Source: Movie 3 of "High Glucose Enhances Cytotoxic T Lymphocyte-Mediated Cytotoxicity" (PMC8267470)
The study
The authors ask how excess glucose affects the functions of cytotoxic T lymphocytes (CTLs), using human CD8+ T cells cultured in normal or high glucose and CD8+ T cells from mice made diabetic with streptozotocin.

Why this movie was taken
It is the diabetic-mouse condition (mouse STZ3) of a 3D killing assay. Target cells are EG7 mouse lymphoma cells embedded in collagen (2 mg/ml). They stably express pCasper, a GFP-RFP FRET apoptosis reporter: yellow means live, green means apoptotic, complete loss of fluorescence means dead. CTLs, bead-stimulated for 3 days, were added on top at 10 per target; no fluorescent label is described for them. The frames appear to include a grey transmitted-light background, which the legend does not mention. Single panel, 20x objective, 37 °C, one frame every 10 min for 24 h. No scale bar or clock is visible in the frames provided.

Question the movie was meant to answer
What happens to the target cells over 24 h with these CTLs, and when?

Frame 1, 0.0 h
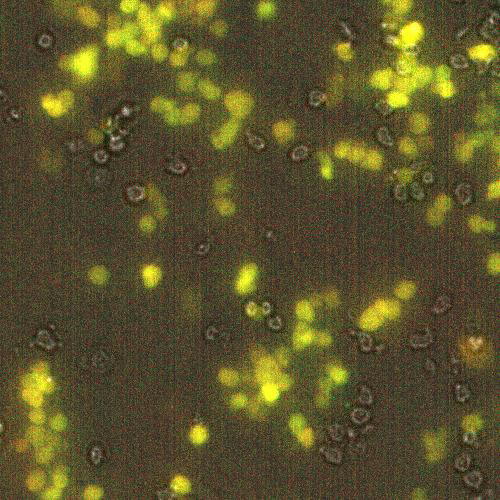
Nearly all the EG7 lymphoma cells are alive at the start. They carry intact pCasper, with GFP and RFP signals together, and sit singly, in pairs and in clumps, some blurred because they lie at other depths in the collagen. A few lean toward GFP, but variable expression or early, spontaneous caspase activity could explain that without CTL attack.

The unlabelled, ring-like or irregular cells visible in transmitted light are probably CTLs, though dead targets that have lost the reporter could look similar. Several already lie beside or over targets, including a small group around one dim EG7 cell, but overlap in projection does not prove a synapse.

A CTL normally crawls through the matrix, recognises peptide-MHC through its T-cell receptor, and delivers perforin and granzymes or engages death receptors such as Fas. Granzyme B and Fas both activate caspases. Cleavage of pCasper's linker then separates GFP from RFP and ends FRET, so the balance shifts toward GFP; membrane rupture lets the reporter leak out and fluorescence vanishes. Fast perforin lysis can skip the GFP-dominant stage.

The experiment asks how quickly, and by which of these routes, CTLs from a diabetic mouse find and kill targets. Killing depends on search as well as lethality, and this movie alone cannot isolate the effect of glucose.

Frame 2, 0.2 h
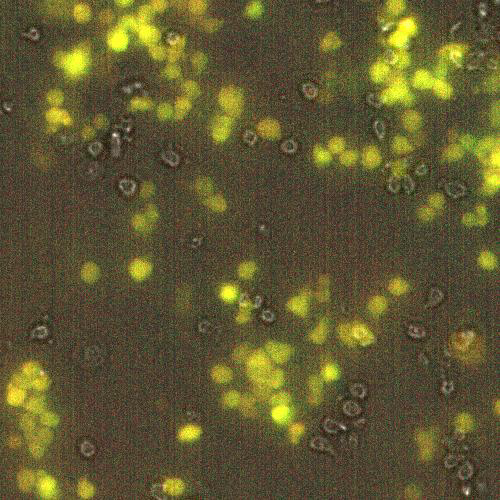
No wave of killing has begun: nearly all EG7 cells keep GFP and RFP together, so pCasper is intact and their membranes still hold it in. The isolated GFP-leaning cell near the field edge is also still fluorescent, so its skew has not led to lysis in these ten minutes.

The targets themselves are moving. The bright elongated body in the central area has probably come apart into two live cells, and neighbouring clumps have loosened and rearranged. This fits actin-driven amoeboid crawling through collagen, though 10-min sampling makes identities uncertain in crowded groups.

Many of the presumed CTLs keep their relative positions once the shared drift is discounted, while some change shape or regroup. They may be pausing, not yet well embedded in the gel, or no longer viable. Ring-like cells now overlie targets in at least two more places, but those targets stay double-positive. If these are true contacts, caspase activation has not yet become detectable.

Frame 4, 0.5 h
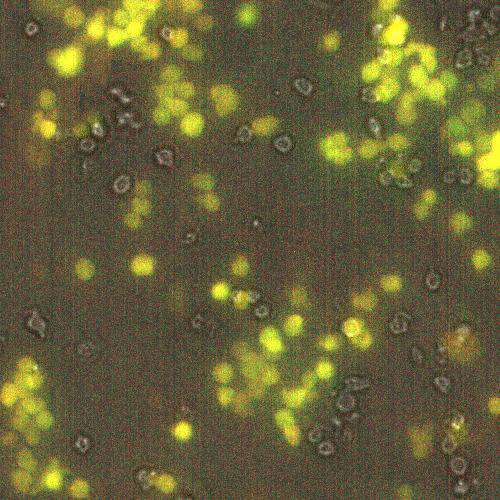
Contact has not yet become killing: most EG7 cells still hold intact pCasper, although presumed CTLs overlie some of them. Near the centre, ring-like cells sit on a target, separate from it by 0.3 h and overlie it again by 0.5 h. To its right, another appears over a target, then at its edge, then over a bright target again. Both targets stay double-positive, so these may be brief scanning contacts, attacks too recent or weak to show, or chance overlap in depth. Chance is plausible, because once the shared drift is removed most presumed CTLs shift by only a small fraction of a cell diameter in ten minutes, no further than the targets do.

The isolated GFP-leaning cell keeps much the same skew, with no sustained rise in GFP over RFP, so caspase cleavage is not visibly progressing there and uneven expression is the simpler reading. A target with granular, presumed CTL material over it, near the lower right, has dimmed; this could be early reporter loss or a move out of focus.

Several presumed CTLs reshape and regroup, so at least some are active; those newly seen in the upper right corner may partly have entered as the field drifted. Targets also keep crawling, a loose row closing into a cluster.

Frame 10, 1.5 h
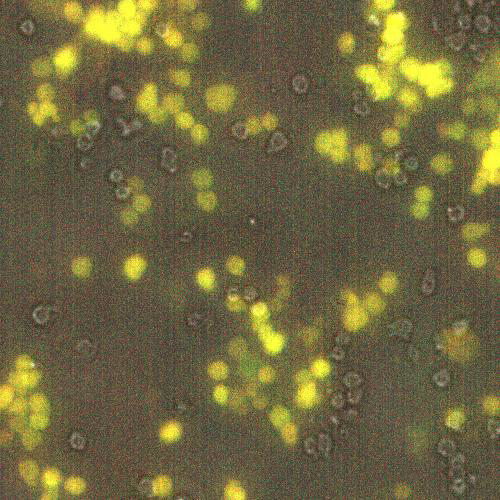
Presumed CTLs still lie beside or over targets without a clear kill. The right-hand central target has a ring-like cell over or against it until 1.3 h; by 1.5 h none clearly overlies it, two lie just below, and the target cluster stays double-positive. Near the centre, presumed CTLs stay beside another target throughout, and one also touches the neighbouring target chain at about 0.8–1.2 h; pCasper remains intact in both. If these encounters are real, recognition may be failing, hits may be sublethal, or caspase activation may lag. Search also looks slow: about half of the places held by presumed CTLs at 0.5 h are still occupied an hour later, much as for the targets themselves.

Two blurred targets are early candidates for damage: one inside the central cluster and one at lower right have dimmed and turned GFP-leaning. Presumed CTLs lie near the latter, though defocus could mimic this change.

The granule-covered target is bright again, which weakens reporter loss there. The isolated GFP-leaning cell has become slightly more balanced, as have most targets in the field, so neither reports advancing caspase cleavage. Live targets continue crawling and regrouping into tighter clusters.

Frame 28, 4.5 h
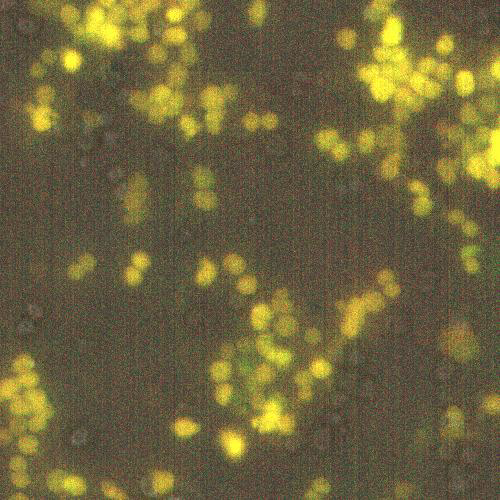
The targets are still surviving, and some are probably dividing, so the CTLs have not gained control by 4.5 h. Two isolated EG7 cells to the left of centre each become a close pair of smaller double-positive cells by about 3.5 h. This looks like cytokinesis, although a hidden neighbour moving out could give the same pair. The two central targets scanned earlier keep intact pCasper, and a target chain overlain by a ring-like cell at 2.0 h survives too. Those encounters were apparently non-lethal, or their effect is very slow.

Possible damage stays scattered. A dim target beside presumed CTLs at upper left has nearly vanished and the lower-right GFP-leaning one has faded, through reporter leakage or defocus. One cell of a right-edge pair now leans toward GFP. The dim GFP-leaning cell in the central cluster persists without lysing.

From about 2.5 h, presumed CTLs fade together across the field, often in place. This suggests a focal shift rather than mass death, and hides further contacts.

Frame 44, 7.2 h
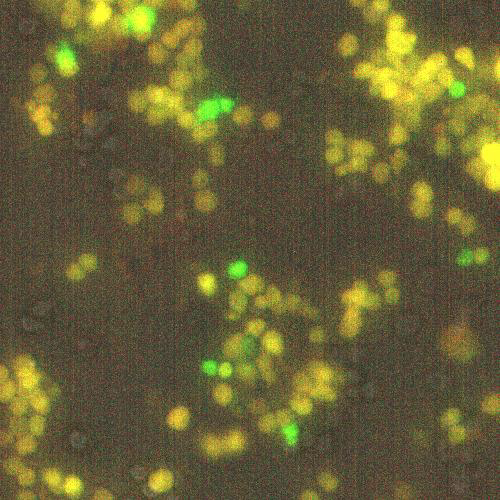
Sustained killing has now begun. Clearly GFP-dominant targets rise from one at 5.0 h to three by 5.8 h and about eight by 7.2 h, spread across separate clusters, although most EG7 cells stay double-positive. Caspases are cutting pCasper in these cells: the GFP donor, no longer quenched by FRET, brightens as RFP emission falls. The scatter would fit independent hits by CTLs that have finally penetrated the gel and engaged targets, but the CTLs are too faint to show the contacts.

The switch is quick. Low in the central cluster, one target has about equal GFP and RFP signals at 6.3 h and is nearly fourfold GFP-dominant ten minutes later, so its caspases cut most of the reporter within one frame interval, by granzyme B or death-receptor signalling. What follows varies. The right-edge cell, whose earlier GFP lean now proves genuine, is still fluorescent after two hours, so its membrane probably holds. Left of centre, one presumed daughter pair is double-positive at 6.3 h, a lobed GFP-dominant mass at 6.5 h, shrunken and elongated at 6.7 h and gone by 6.8 h. Its membranes probably failed within about 20 min of caspase activation, though displacement is possible.

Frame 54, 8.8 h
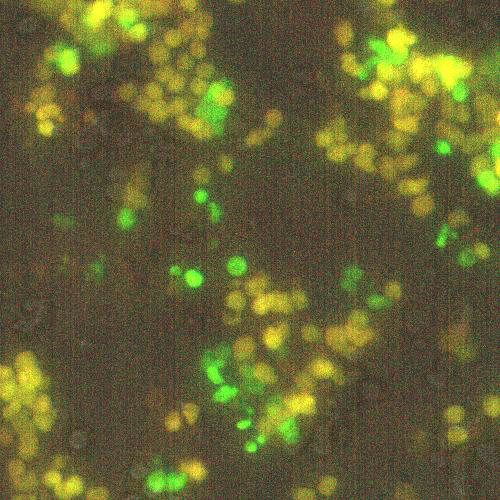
Killing is accelerating and becoming local. GFP-dominant bodies rise from about eight to more than twenty, though some are fragments of one cell and most EG7 cells keep intact pCasper. Along the left side of the central cluster, several neighbouring targets switch between 8.0 and 8.3 h, while the large lower-left clump stays double-positive. This patchiness would fit a few CTLs killing serially or several converging on one site, but the CTLs cannot be followed.

Deaths take different courses. The isolated bright target above the cluster is double-positive at 7.5 h, GFP-dominant at 7.7 h and split into two bodies by 8.0 h, as apoptotic fragmentation would produce. Its GFP-dominant neighbour repeatedly becomes lobed and rounds up again, probably by actomyosin-driven blebbing, yet still holds its reporter. The isolated pair farther left is double-positive at 8.0 h, diffuse and GFP-leaning at 8.3 h and almost gone by 8.8 h. Its membranes probably failed soon after caspase activation, perhaps from heavier perforin damage.

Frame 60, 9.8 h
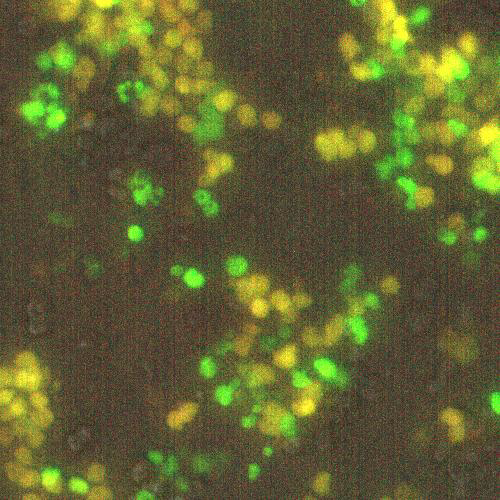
Killing is now spreading through neighbouring targets while other groups escape. In the right-hand cluster, one EG7 cell leans toward GFP at 9.0 h and is GFP-dominant by 9.2 h; targets farther up the cluster follow at 9.5 h, and by 9.7 h several form a GFP-dominant column. This order would fit a CTL killing serially or several arriving in turn, though unseen CTLs leave both as guesses. A double-positive cell touching the first victim survives, so death does not simply pass to every neighbour.

The upper-left trio switches between 9.5 and 9.8 h, with ring-like lobes beside it; similar rings form nearby, probably blebs or apoptotic bodies with reporter around a clear centre. At the bottom edge, a double-positive cell beside a GFP-dominant pair switches by 9.2 h, and by 9.8 h only faint, scattered remnants remain, suggesting membrane failure. In contrast, the two isolated GFP-dominant cells above the central cluster still retain reporter, and the large lower-left clump remains mostly alive.

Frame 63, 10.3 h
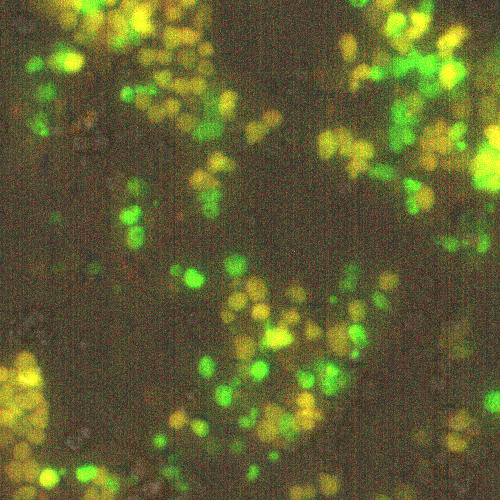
The EG7 cells are still being killed one by one, with neighbours in very different states. Inside the central cluster, one target has intact pCasper at 10.0 h, leans toward GFP at 10.2 h and is a compact, bright GFP-dominant cell by 10.3 h, so caspases cleave most of its reporter within about 20 min. Below left, a live pair separates by 10.2 h; one partner then leans toward GFP while the other stays double-positive, fitting a hit on a single cell. GFP-dominance also extends through the upper-right cluster.

Later stages diverge too. The upper-left trio, converted only about half an hour earlier, dims to faint remnants, probably as membranes fail. Yet several GFP-dominant cells in and above the central cluster keep their reporter and barely move while double-positive cells rearrange around them, suggesting that apoptosis stops crawling before membranes rupture. The lower-left clump remains largely alive; unseen CTLs may not have reached it.

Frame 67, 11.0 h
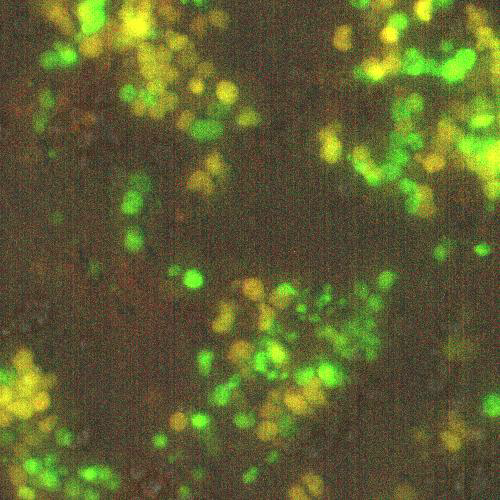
The killing now reaches the lower-left clump's fringe: its lower cells turn GFP-dominant from 10.5 h, while its main mass stays largely double-positive. CTLs have probably reached that edge, though they remain unseen.

In the central cluster, execution is fast. An upper target is double-positive at 10.3 h, leans toward GFP at 10.5 h, is lobed and GFP-dominant by 10.7 h, and small bodies lie scattered there by 11.0 h. This fits caspase-driven blebbing and fragmentation. The compact GFP-dominant cell from 10.3 h also appears to break into pieces. The large target at the cluster's right side keeps intact pCasper until 10.8 h, then a broad, dim GFP-dominant patch occupies its place, perhaps swollen or leaking cells.

The hit partner of the lower-left pair completes its switch by 10.5 h; its neighbour survives. Endings still differ: the GFP-dominant cell atop the cluster fades away by 10.8 h, probably as its membrane fails, yet the isolated bright one nearby keeps its reporter more than three hours after switching.

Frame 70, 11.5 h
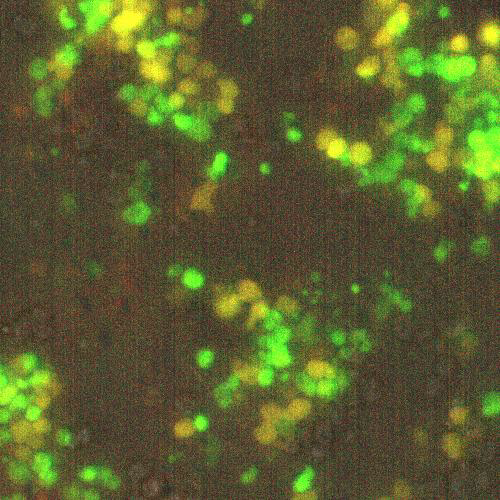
The killing has now broken into the main mass of the lower-left clump: its upper EG7 cells, mostly double-positive at 11.0 h, begin leaning toward GFP by 11.2 h, and many are GFP-dominant by 11.5 h. The lower margin of the upper-left clump also converts between 11.2 and 11.5 h. Serial killing or several CTLs arriving could produce this, and the CTLs remain unseen.

Small groups show selective hits. At the bottom edge, one target switches by 11.3 h beside a surviving partner. Below the upper-left clump, one cell becomes GFP-dominant while its neighbour stays double-positive.

An isolated target near that clump probably moves away and switches by 11.2 h, then separates into several small bodies by 11.5 h, as apoptotic fragmentation would produce. The broad GFP-dominant patch in the central cluster also thins into scattered bodies, favouring fragmentation and reporter loss over swelling. The surviving partner of the earlier lower-left pair still keeps intact pCasper about an hour after its neighbour's switch.

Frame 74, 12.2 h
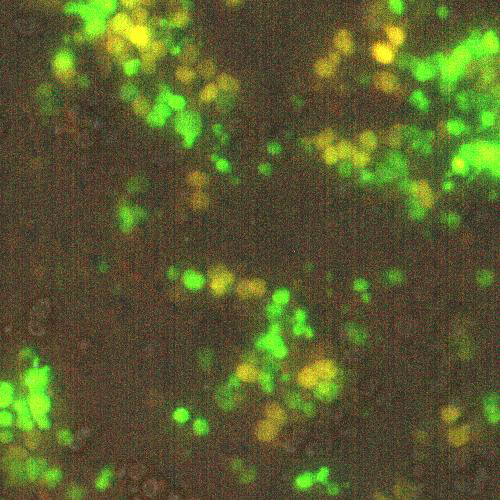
CTL killing is now catching targets that were previously spared. The surviving partner of the lower-left pair keeps intact pCasper until 11.7 h, is GFP-dominant by 11.8 h, becomes lobed at 12.0 h and compact by 12.2 h. It therefore outlived its neighbour's switch by over an hour, more consistent with a later, separate hit than with one shared attack. At the bottom edge, the other spared partner switches by 12.0 h, and the pair then breaks up. The upper lower-left clump is now almost entirely GFP-dominant.

Live EG7 cells still behave normally. An isolated elongated target rounds up at 11.7–11.8 h and becomes two double-positive cells by 12.0 h, probably by mitosis, while the GFP-dominant cell just above it fragments. In the right-hand cluster, a live cell stretches at 11.7 h, trailing a tail, and reaches the dying mass by 11.8 h.

The isolated GFP-dominant cell left of the central cluster fades from 11.8 h, suggesting membrane failure, while the one above it still retains its reporter. Ring-like cells, possibly CTLs, reappear at left, away from targets.

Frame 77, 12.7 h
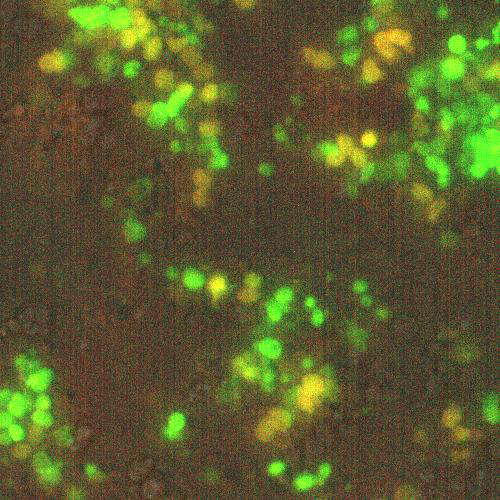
Killing continues at the edges of surviving groups, while many targets hit earlier move from caspase activation into break-up and leakage. In the right-hand cluster, the double-positive row shows a GFP lean at its far end by 12.5 h and a distinct GFP-dominant cell there by 12.7 h, while its immediate neighbours keep intact pCasper. One survivor there rounds up and brightens by 12.7 h, perhaps entering mitosis or rising into focus. A live target in the central cluster now also leans toward GFP.

The lower-left clump resolves into separate, rounded GFP-dominant bodies, suggesting that dying cells contract and detach or fragment, with many still retaining reporter. The bottom-edge remnants spread into three bodies. Below the right-hand cluster, an isolated GFP-dominant body fades, probably by leakage or defocus, while two live cells separate from the dying mass.

The GFP-dominant lower-left pair draws together and shifts. Apoptotic cells can therefore still be displaced, perhaps pulled by the matrix or pushed by unseen CTLs.

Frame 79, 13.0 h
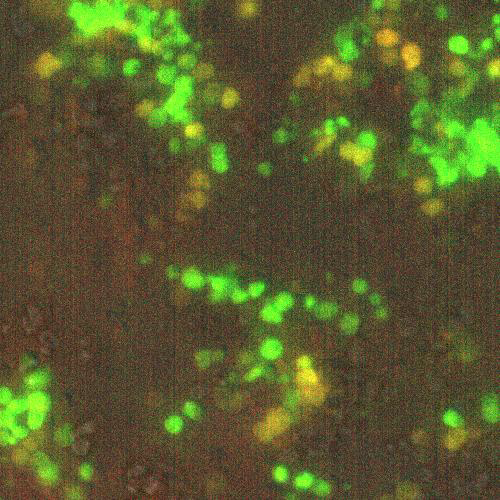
The CTLs' killing now sweeps through survivors that were standing next to dying cells. Above the central cluster, one bright EG7 cell is double-positive at 12.7 h and GFP-dominant by 12.8 h. The pair beside it converts in turn and is wholly GFP-dominant by 13.0 h. This sequence along a row fits serial killing or closely timed separate hits. The upper-left clump's right margin converts heavily too, and one cell of the lower-right trio switches by 12.8 h beside surviving partners.

In the right-hand cluster, the first GFP-dominant cell of the row breaks into small bodies by 13.0 h. The survivor that had rounded up shows no clear division. A GFP-dominant cell now lies near its place, probably the same cell, so my mitosis suggestion weakens.

Left of centre, a dim GFP-dominant cell present at 12.8 h is gone by 13.0 h, probably through membrane failure. The lower-left pair separates again, while bright targets low in the central cluster still keep intact pCasper.

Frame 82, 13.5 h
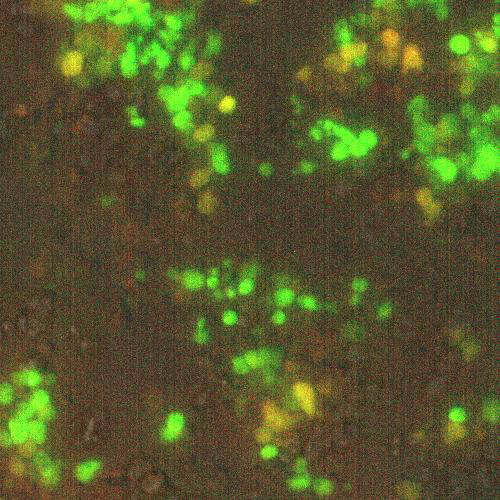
The CTLs' attack has now finished off the right-hand row. Two adjoining EG7 cells hold intact pCasper at 13.0 h, one is still double-positive at 13.2 h, and none remains by 13.3 h. Successive hits by one CTL or closely timed separate ones would both fit. The GFP-dominant cells then draw into a compact chain but retain their reporter, so caspase activation again comes before membrane failure.

On the edge of the upper-left clump, a dim double-positive target appears GFP-dominant by 13.2 h and a pair of small bodies by 13.5 h, probably apoptotic fragments. The GFP-dominant row above the central cluster also disperses into smaller bodies, and a bright rounded one below it is replaced by dimmer lobes at 13.5 h, through break-up, leakage or displacement.

Survivors still move. Two double-positive cells below the right-hand mass come together without switching, and a bright target low in the central cluster rounds, then elongates with pCasper intact. Proximity to dying cells is therefore not enough to kill.

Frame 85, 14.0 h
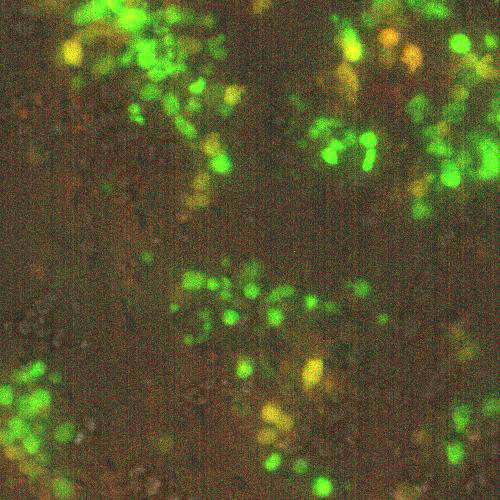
The EG7 cells hit earlier are now breaking apart, while CTL killing continues against isolated survivors. Below the right-hand mass, one of the two double-positive cells leans toward GFP by 13.8 h and is GFP-dominant by 14.0 h, so their earlier survival together was only a delay. In the lower-right trio, GFP-dominance covers a lobed mass by 13.7–13.8 h, which becomes two bodies by 14.0 h; either the partner switched too or the first victim split.

The recently compacted chain separates into rounded bodies by 13.7–13.8 h, with dimmer material on its left by 14.0 h, fitting contraction followed by apoptotic fragmentation. The lower-left pair separates, and its brighter body vanishes between 13.8 and 14.0 h, more than two hours after the pair's caspase activation. Sudden membrane failure is likely, though displacement is possible.

By contrast, a bright double-positive cell beside the upper-left clump meets a neighbour and parts again with pCasper intact. Live targets low in the central cluster also keep moving.

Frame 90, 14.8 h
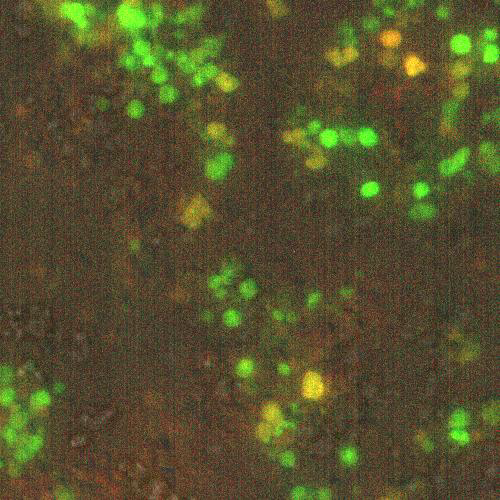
The dying EG7 cells are now mostly clearing, and new caspase activation is sparse. At the upper left of the central cluster, the isolated target that switched at 7.7 h loses about a quarter of its GFP signal between 14.0 and 14.7 h and is gone by 14.8 h. It apparently held its reporter for about seven hours after caspase activation, until slow leakage or GFP loss ended in probable membrane failure. Other GFP-dominant bodies nearby become fewer and dimmer, and the large GFP-dominant mass at the right edge also dims and shrinks. Reporter loss is thus overtaking new conversion.

A live target shows that a dying neighbourhood need not be lethal. Double-positive material above the compact dying chain moves down into it by 14.5 h, emerges at its left side by 14.7 h, and lies there as two double-positive bodies by 14.8 h. It could be a crawling cell that divided, or two live cells separating. Meanwhile the chain's elongated right-hand body splits into two rounded bodies that retain reporter and drift apart.

Low in the central cluster, GFP-dominant fragments appear against the surviving targets at 14.7–14.8 h, perhaps a new hit or displaced debris. The bright survivor above them still keeps intact pCasper.

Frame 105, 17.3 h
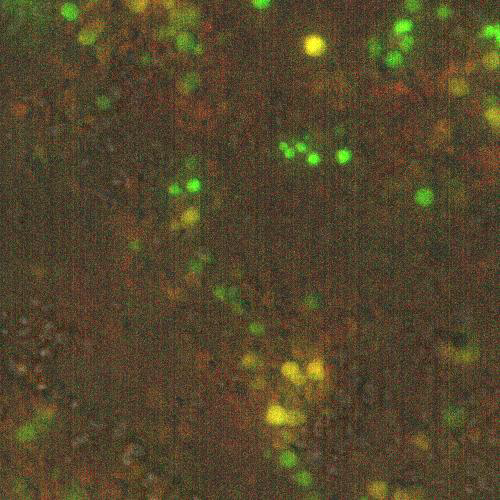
The dying EG7 population is now mostly losing its reporter, while fewer new hits occur. The lower-left and upper-left GFP-dominant clumps dim progressively from about 15.3 h and are largely gone by 17.0–17.3 h, fitting secondary membrane failure hours after caspase activation. An isolated GFP-dominant cell below the former dying chain instead stays bright until 16.7 h and is lost by 17.0 h, suggesting abrupt rupture, though displacement is possible.

CTL killing has probably not stopped. A double-positive target beside that chain, perhaps one of the earlier survivors, is intact at 16.0 h, GFP-dominant at 16.2 h, surrounded by small bodies from 16.3 h and a string of fragments by 17.3 h: its escape was only a delay. Farther left, a GFP-dominant pair appears by 17.0 h beside a live cell.

Survivors persist low in the central cluster. One bright cell there becomes two double-positive bodies between 15.7 and 16.0 h, perhaps by division, and neither has switched by 17.3 h.

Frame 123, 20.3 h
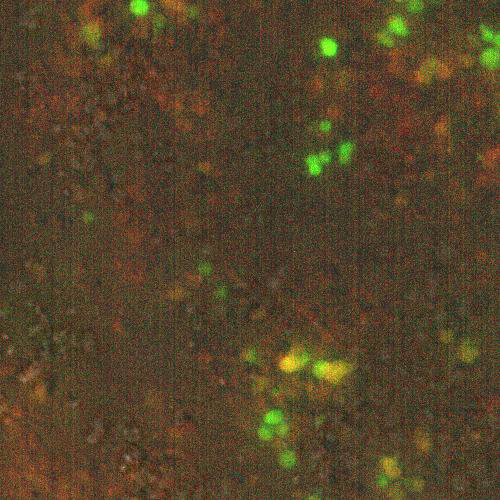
The CTLs' killing now appears to reach several of the last bright survivors, so the earlier slowdown in new hits was not an end to the attack. The isolated target at the top, rounded and bright from 17.3 to 17.8 h, is two double-positive bodies by 18.2 h, probably by division, and a dimmer chain by 18.8 h. Part of the group is GFP-dominant at 19.0 h while its partner still holds intact pCasper; the whole group has switched by 19.3 h, and only one compact body remains by 20.3 h. If it did divide, proliferation only delayed its loss, and the staggered switches would fit separate hits on the daughters.

Low in the central cluster, GFP-dominant bodies appear among the live cells by 18.8 h. The lower targets convert by 19.3 h and become a small group of rounded bodies, while two bright cells above still keep intact pCasper. A right-edge survivor also switches by 18.8 h.

Endings remain abrupt in places: the isolated GFP-dominant cell on the right stays bright until 18.7 h and is gone by 19.0 h, fitting membrane rupture. The live cell beside the left GFP-dominant pair vanishes by 18.3 h without a captured switch, through rapid lysis or displacement.

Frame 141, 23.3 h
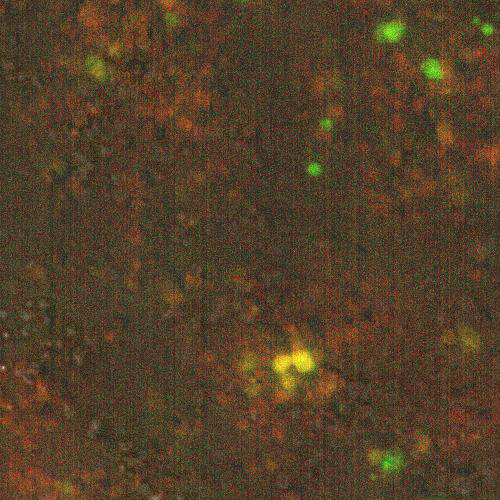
The CTLs' assault is dwindling. Few intact EG7 cells remain to be hit, and those already dying are losing their last reporter. The compact GFP-dominant survivor of the top group stays bright until 21.8 h, dims by 22.3 h and is gone by 22.8 h, over three hours after that group's switch, as late membrane failure would produce. Below it, several apoptotic bodies dwindle to two small ones. The rounded bodies under the central survivors disappear one after another; the last holds steady until 23.2 h and is gone at 23.3 h, more like sudden rupture than a slow leak.

New hits still occur: at upper right, a dim double-positive pair gives way to a bright GFP-dominant cell by 20.8 h, which still holds its reporter. At lower right, a GFP-dominant body appears by 21.8 h and ends beside the live targets there.

Low in the central cluster, at least two bright cells keep intact pCasper, rearranging into a tight group as their GFP-dominant neighbours disappear. Killing is thus extensive but incomplete. They may have escaped contact, resisted, or met CTLs now exhausted or too sparse; unseen CTLs leave this open.

